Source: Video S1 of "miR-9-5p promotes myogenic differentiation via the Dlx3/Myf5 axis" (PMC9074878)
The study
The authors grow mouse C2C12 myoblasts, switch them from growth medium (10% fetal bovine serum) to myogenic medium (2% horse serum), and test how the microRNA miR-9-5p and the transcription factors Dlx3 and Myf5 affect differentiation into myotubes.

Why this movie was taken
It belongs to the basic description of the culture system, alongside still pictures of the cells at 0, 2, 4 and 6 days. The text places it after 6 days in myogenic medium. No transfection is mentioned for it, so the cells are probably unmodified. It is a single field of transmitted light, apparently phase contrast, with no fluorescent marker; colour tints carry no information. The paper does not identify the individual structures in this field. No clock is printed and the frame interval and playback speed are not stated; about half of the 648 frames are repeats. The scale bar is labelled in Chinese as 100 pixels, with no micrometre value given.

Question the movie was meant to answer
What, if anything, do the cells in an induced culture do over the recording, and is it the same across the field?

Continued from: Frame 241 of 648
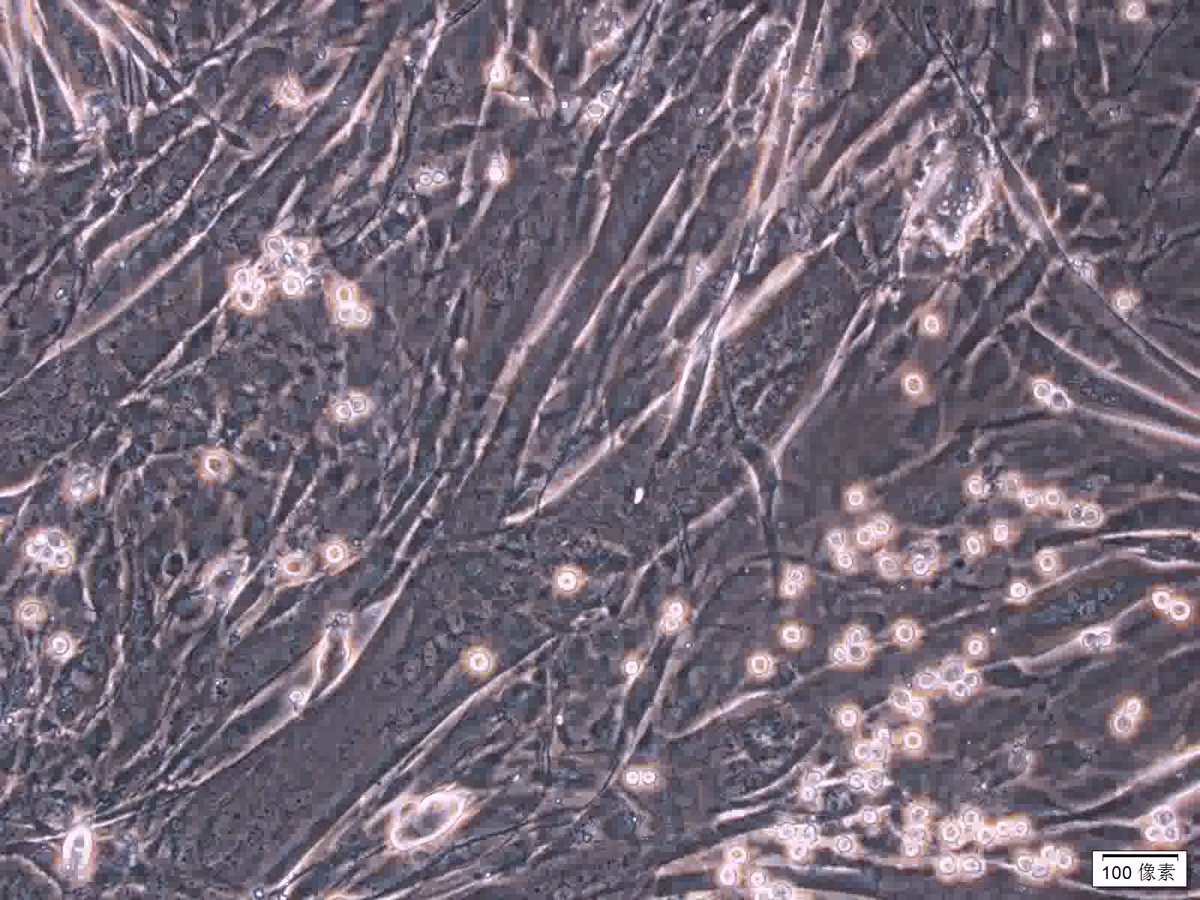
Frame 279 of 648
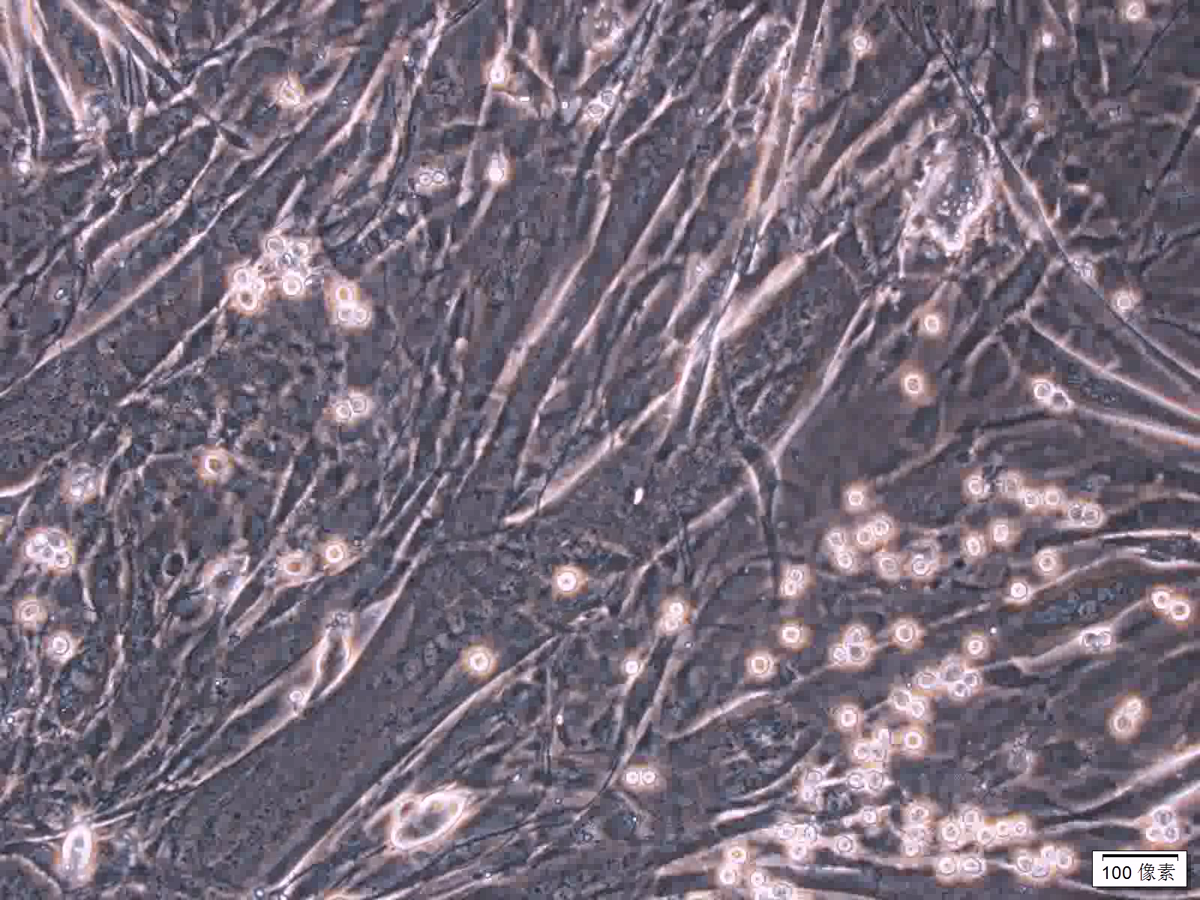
The central myotube beats four times in this interval and relaxes fully after each twitch. From the low position its riding round cells are pulled toward the upper end, and the fleck and upper cytoplasm approach them each time. The segment between fleck and nearer rider shortens by about 4%, then re-lengthens, as expected if myosin pulls there and elastic recoil follows.

The twitches are alike in size and evenly spaced. An all-or-none trigger releasing a similar amount of stored calcium each time would give this, but firm anchorage could also limit the travel. Nothing suggests summation into tetanus, since each relaxation is complete.

The narrow upper strap and the lower-left border again shift a little in step, while the granular strap among the crowded round cells does not. Activity is therefore regional, neither confined to one cell nor shared by the whole field.

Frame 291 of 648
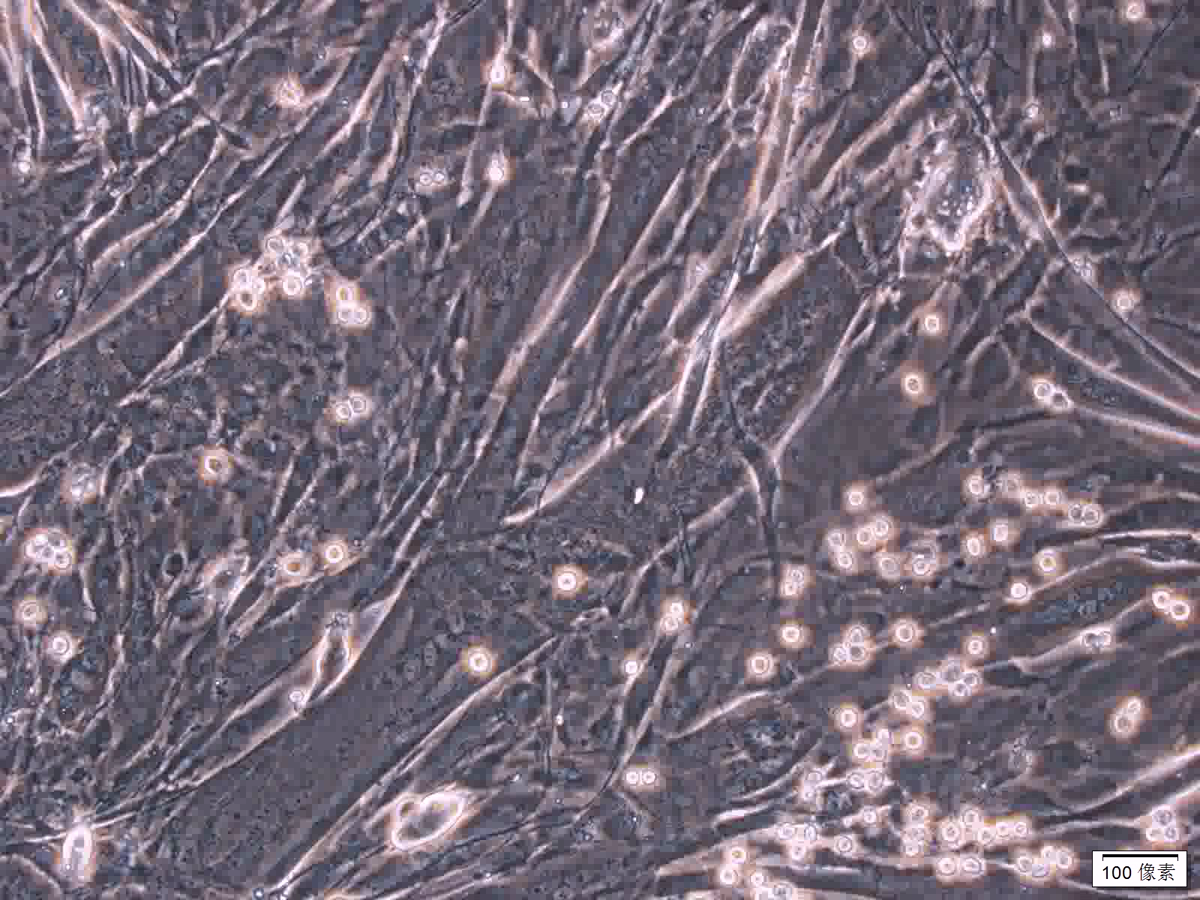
The central myotube gives one complete twitch here, which fits its steady rhythm over so short an interval; it has not gone quiet. Its two riding round cells stay low, are pulled toward the upper end, and return. The fleck moves toward them as they rise, so the middle segment shortens and recovers as before.

Round cells just off the strap keep their places, which excludes stage drift or fluid flow. Rapid shortening followed by slower return fits crossbridge force and then relaxation with elastic recoil, though calcium is not measured.

The slight movements of the narrow upper strap and the lower-left border accompany this twitch too. Most of the culture, including the crowded side, shows no shift with it.

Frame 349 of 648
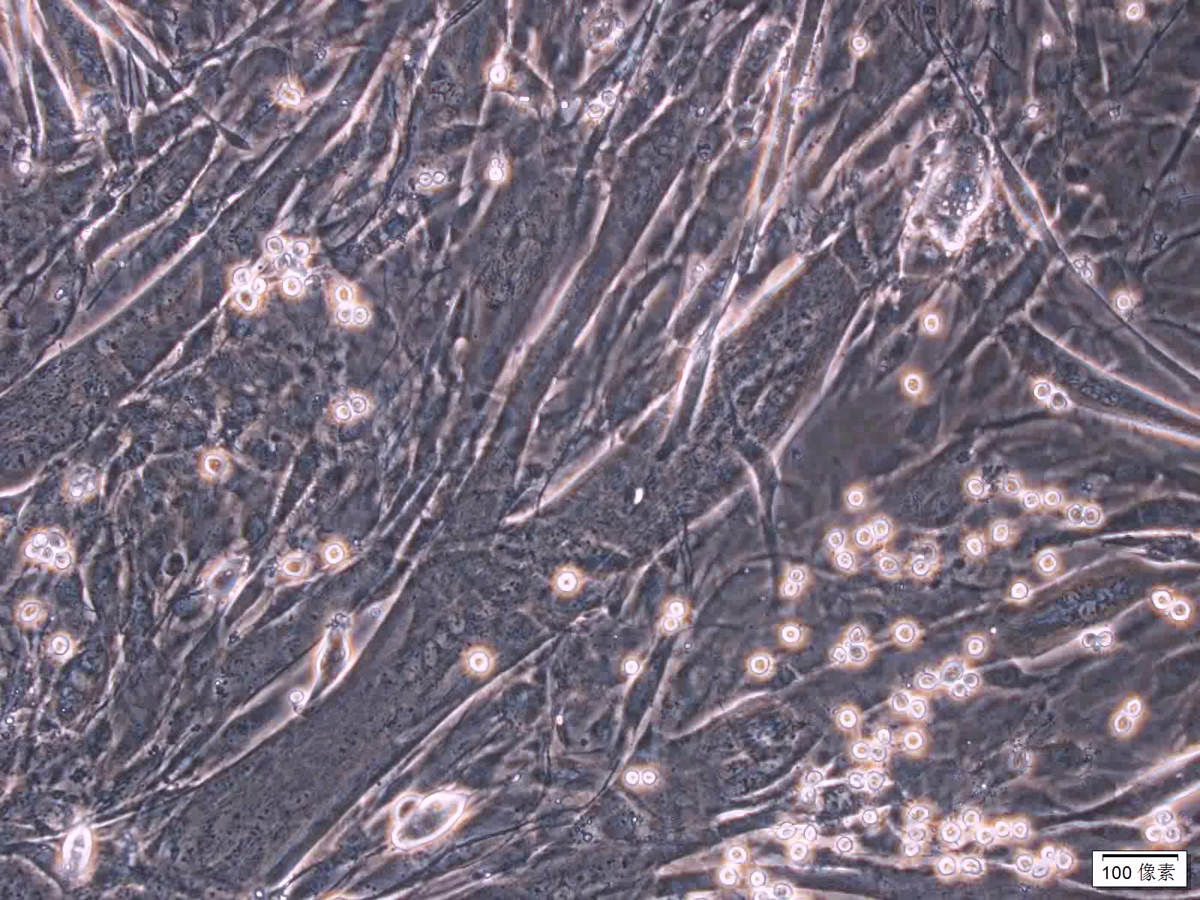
The central myotube keeps beating, with six complete twitches here, and is relaxed at the close. The riding round cells rise and fall with each, with the fleck and upper cytoplasm moving to meet them. The rhythm and size of the twitches do not falter, so excitation, calcium handling and anchorage are probably all holding up.

The clearer cytoplasm shows that fusion is not confined to this cell: broad granular straps also lie at the left edge and among the round cells at lower right, the latter with what look like clustered nuclei. Neither moves with the beat. Fusion is thus more widespread than contraction, probably because sarcomere assembly or excitability matures unevenly, or because these straps lie outside the region that is linked. No striations are clearly resolved.

The bleb on the large cell beside the lower stretch has grown into a phase-dark dome.

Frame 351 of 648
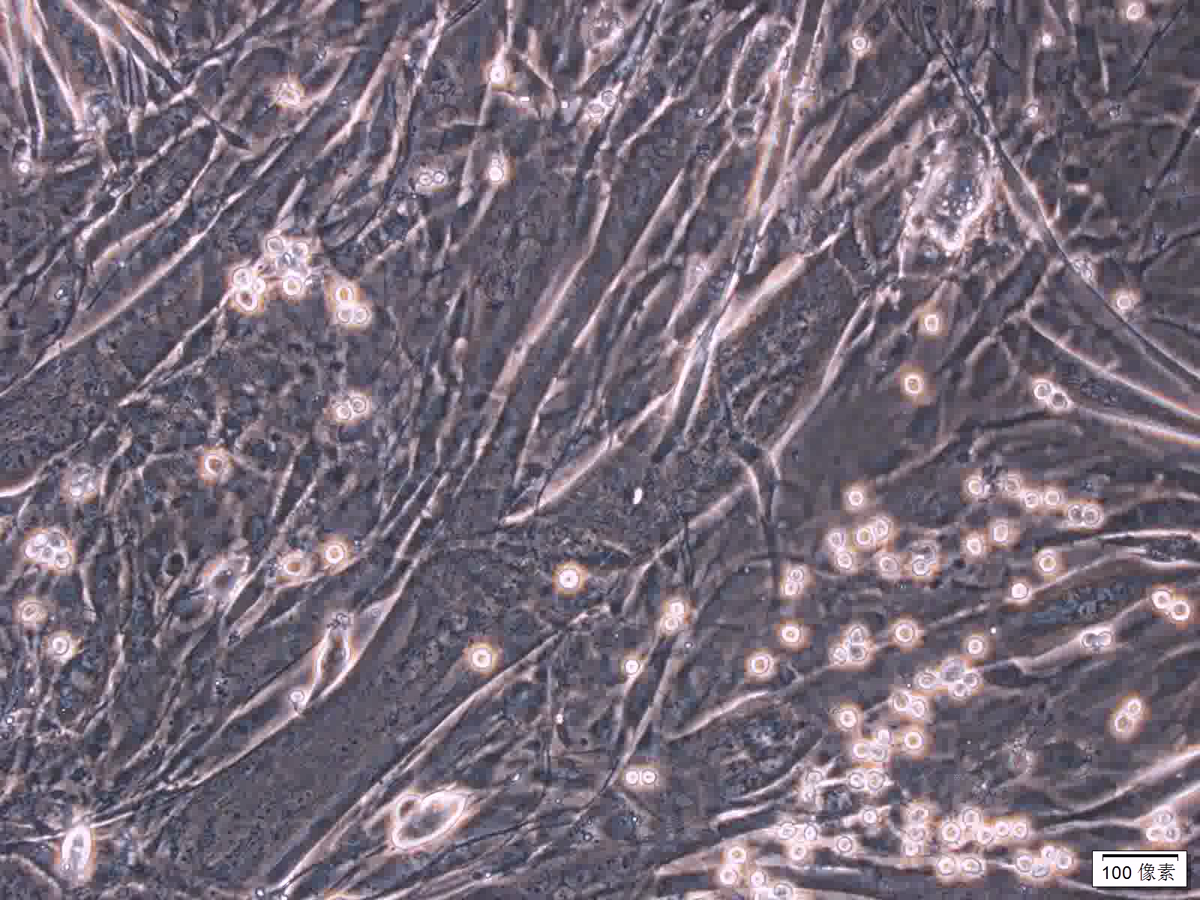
The central myotube begins another twitch, and its onset is captured in this short step. Both round cells riding on it jump toward its upper end while the fleck and the upper cytoplasm jump the other way. Round cells just off the strap stay put. The interval ends with the cell shortened, so relaxation is not yet seen.

The distance from fleck to nearer rider falls by about 4%, while the two riders keep their spacing. The shortening therefore lies mainly above the riders, and the stretch carrying them moves as a block toward it. Myosin pulling in the middle while adhesions hold the ends would give this pattern.

The abrupt onset fits a calcium-triggered twitch better than migration or creep, though calcium is unmeasured. The narrow upper strap and the lower-left border shift slightly at the same moment, so they are either activated with it or pulled.

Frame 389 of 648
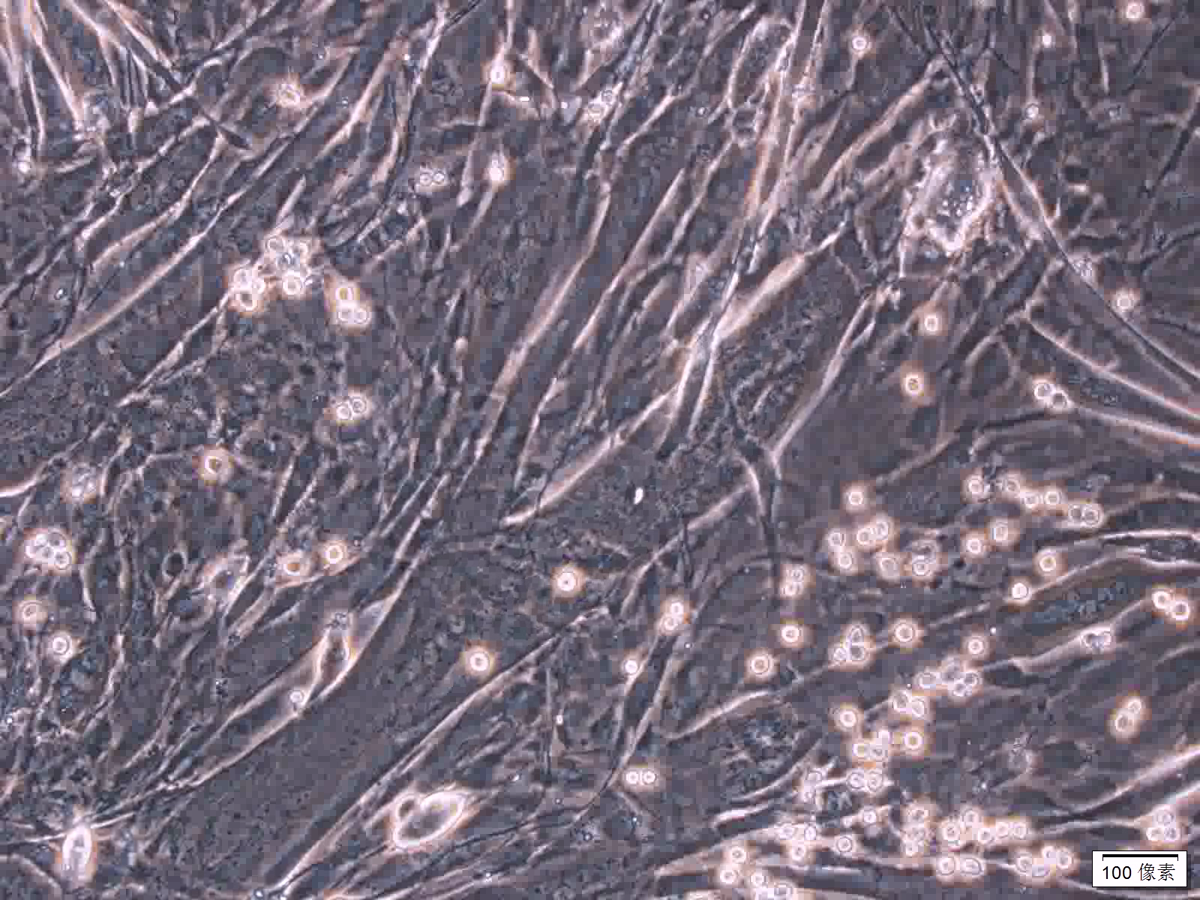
The central myotube relaxes from the twitch that had just begun, then completes three more and ends at rest. The riders drop to the low position after each pull, which rules out lasting contracture.

Relaxation is not simultaneous along the cell. As the first twitch ends, the upper cytoplasm starts back and the nearer rider is almost home while the lower rider still lags, so the two riders briefly come closer together. The fleck moves a little further toward the lower end before it returns. The upper stretch is probably letting go first while the lower stretch still carries tension and draws the middle toward it. Uneven calcium clearance, sarcomere content or elasticity could each cause this.

The narrow upper strap and the lower-left border continue to move in step, weakly; other fused straps do not.

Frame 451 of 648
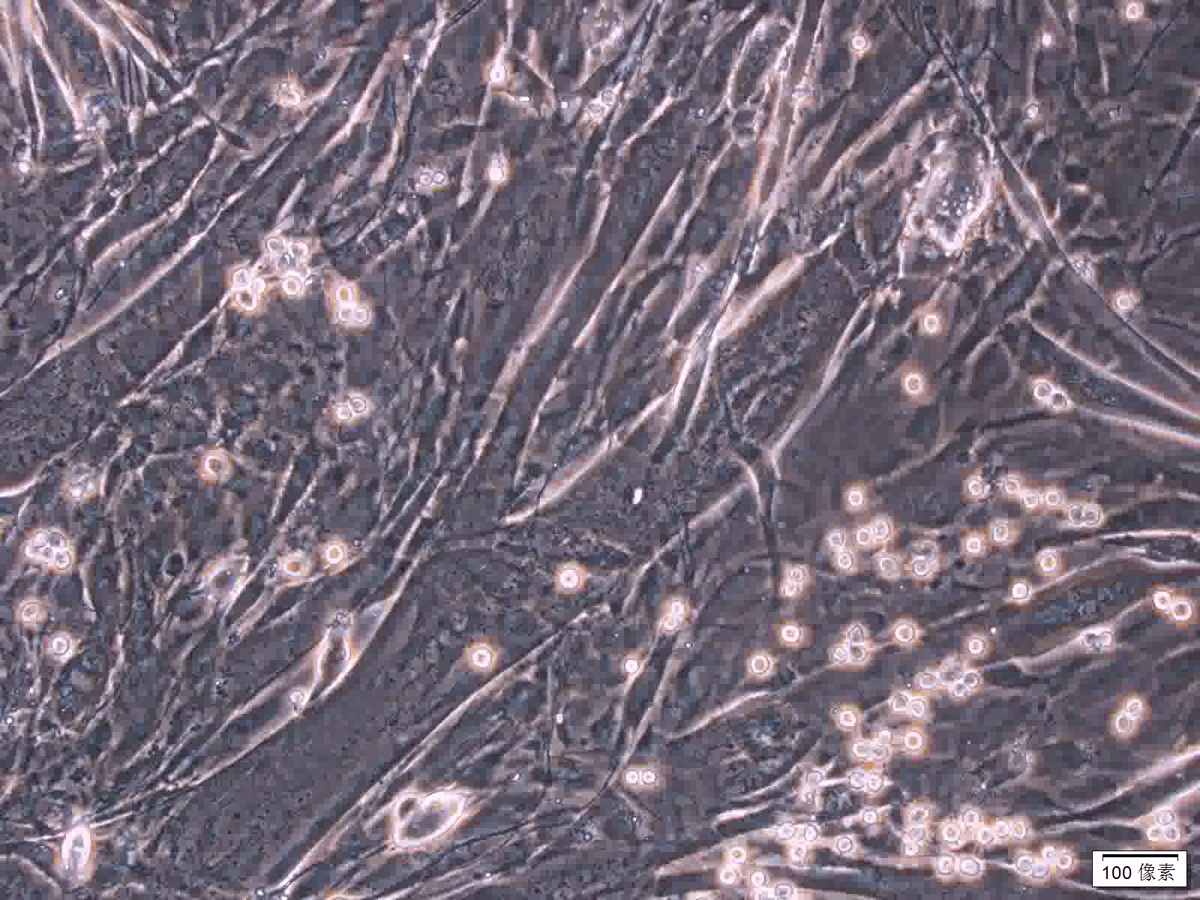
The central myotube beats steadily through the whole interval, with six complete twitches and a seventh under way at the close. The riding round cells return to nearly the same two positions each time and keep their spacing when fully displaced, while the fleck comes to meet them. Such repeatable excursions suit an all-or-none trigger, although anchorage could also limit the travel.

The beats are now almost exactly ten frames apart, slightly longer than the nine and a half near the start. If the frames are evenly timed, the intrinsic pacemaking has slowed by a few percent, as ionic balance, temperature or fatigue might cause; the size of each twitch has not dropped, so loss of force is not evident. The displaced state at the close is simply the latest beat.

The weak, synchronous movement of the narrow upper strap and the lower-left border persists.

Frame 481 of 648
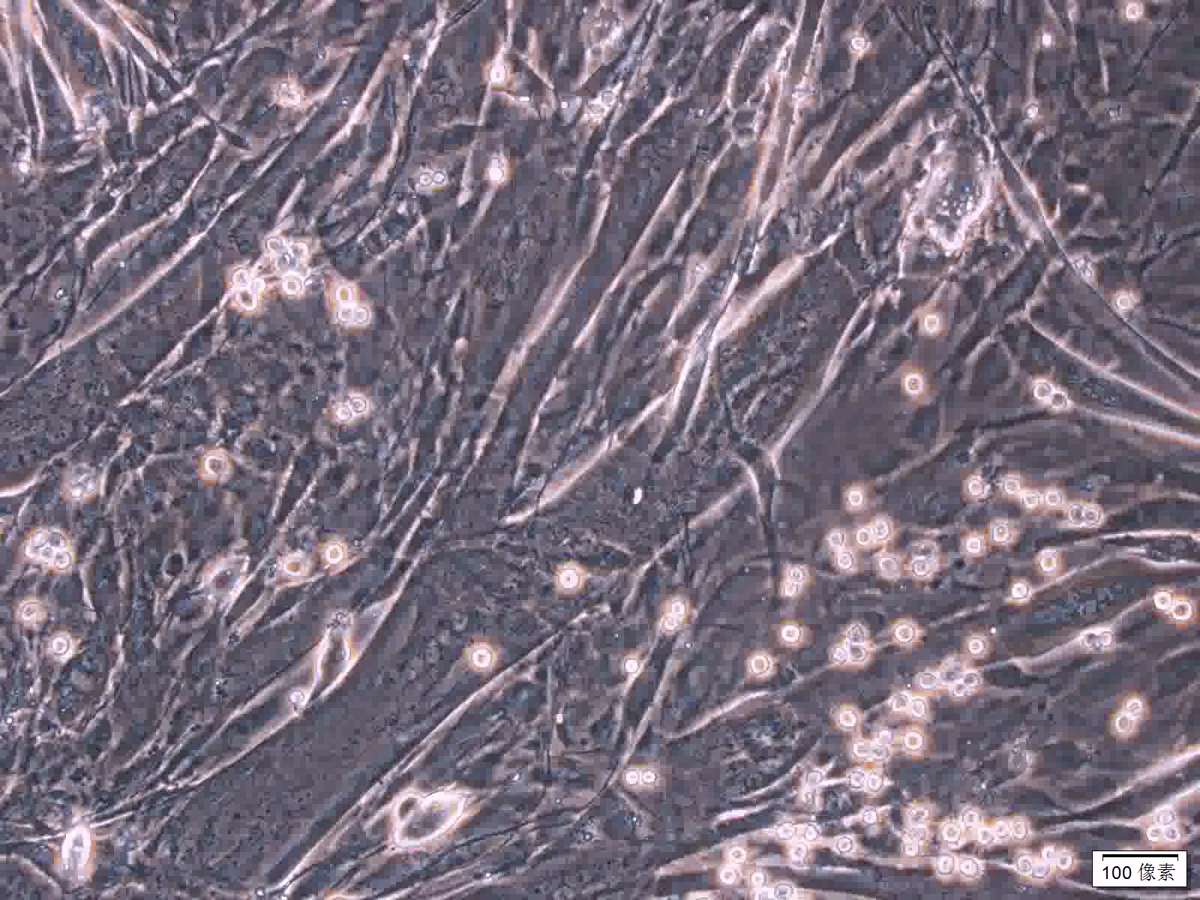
The central myotube relaxes from the pull that was under way, twitches twice more with full recovery, and is shortened again at the close. Its riding round cells are drawn toward the upper end each time, while the fleck and upper cytoplasm move toward them; round cells beside the strap hold still.

The repeated full release argues against tetanic fusion or contracture. The even alternation is the cell's own beat, which recurs about every ten frames, and not a new burst. Repetitive spontaneous depolarisation, with SERCA clearing calcium each time, would explain it, but neither is measured.

The narrow upper strap and the lower-left border move weakly in step, as before. Whether they are excited with the central cell or only tugged is still open.

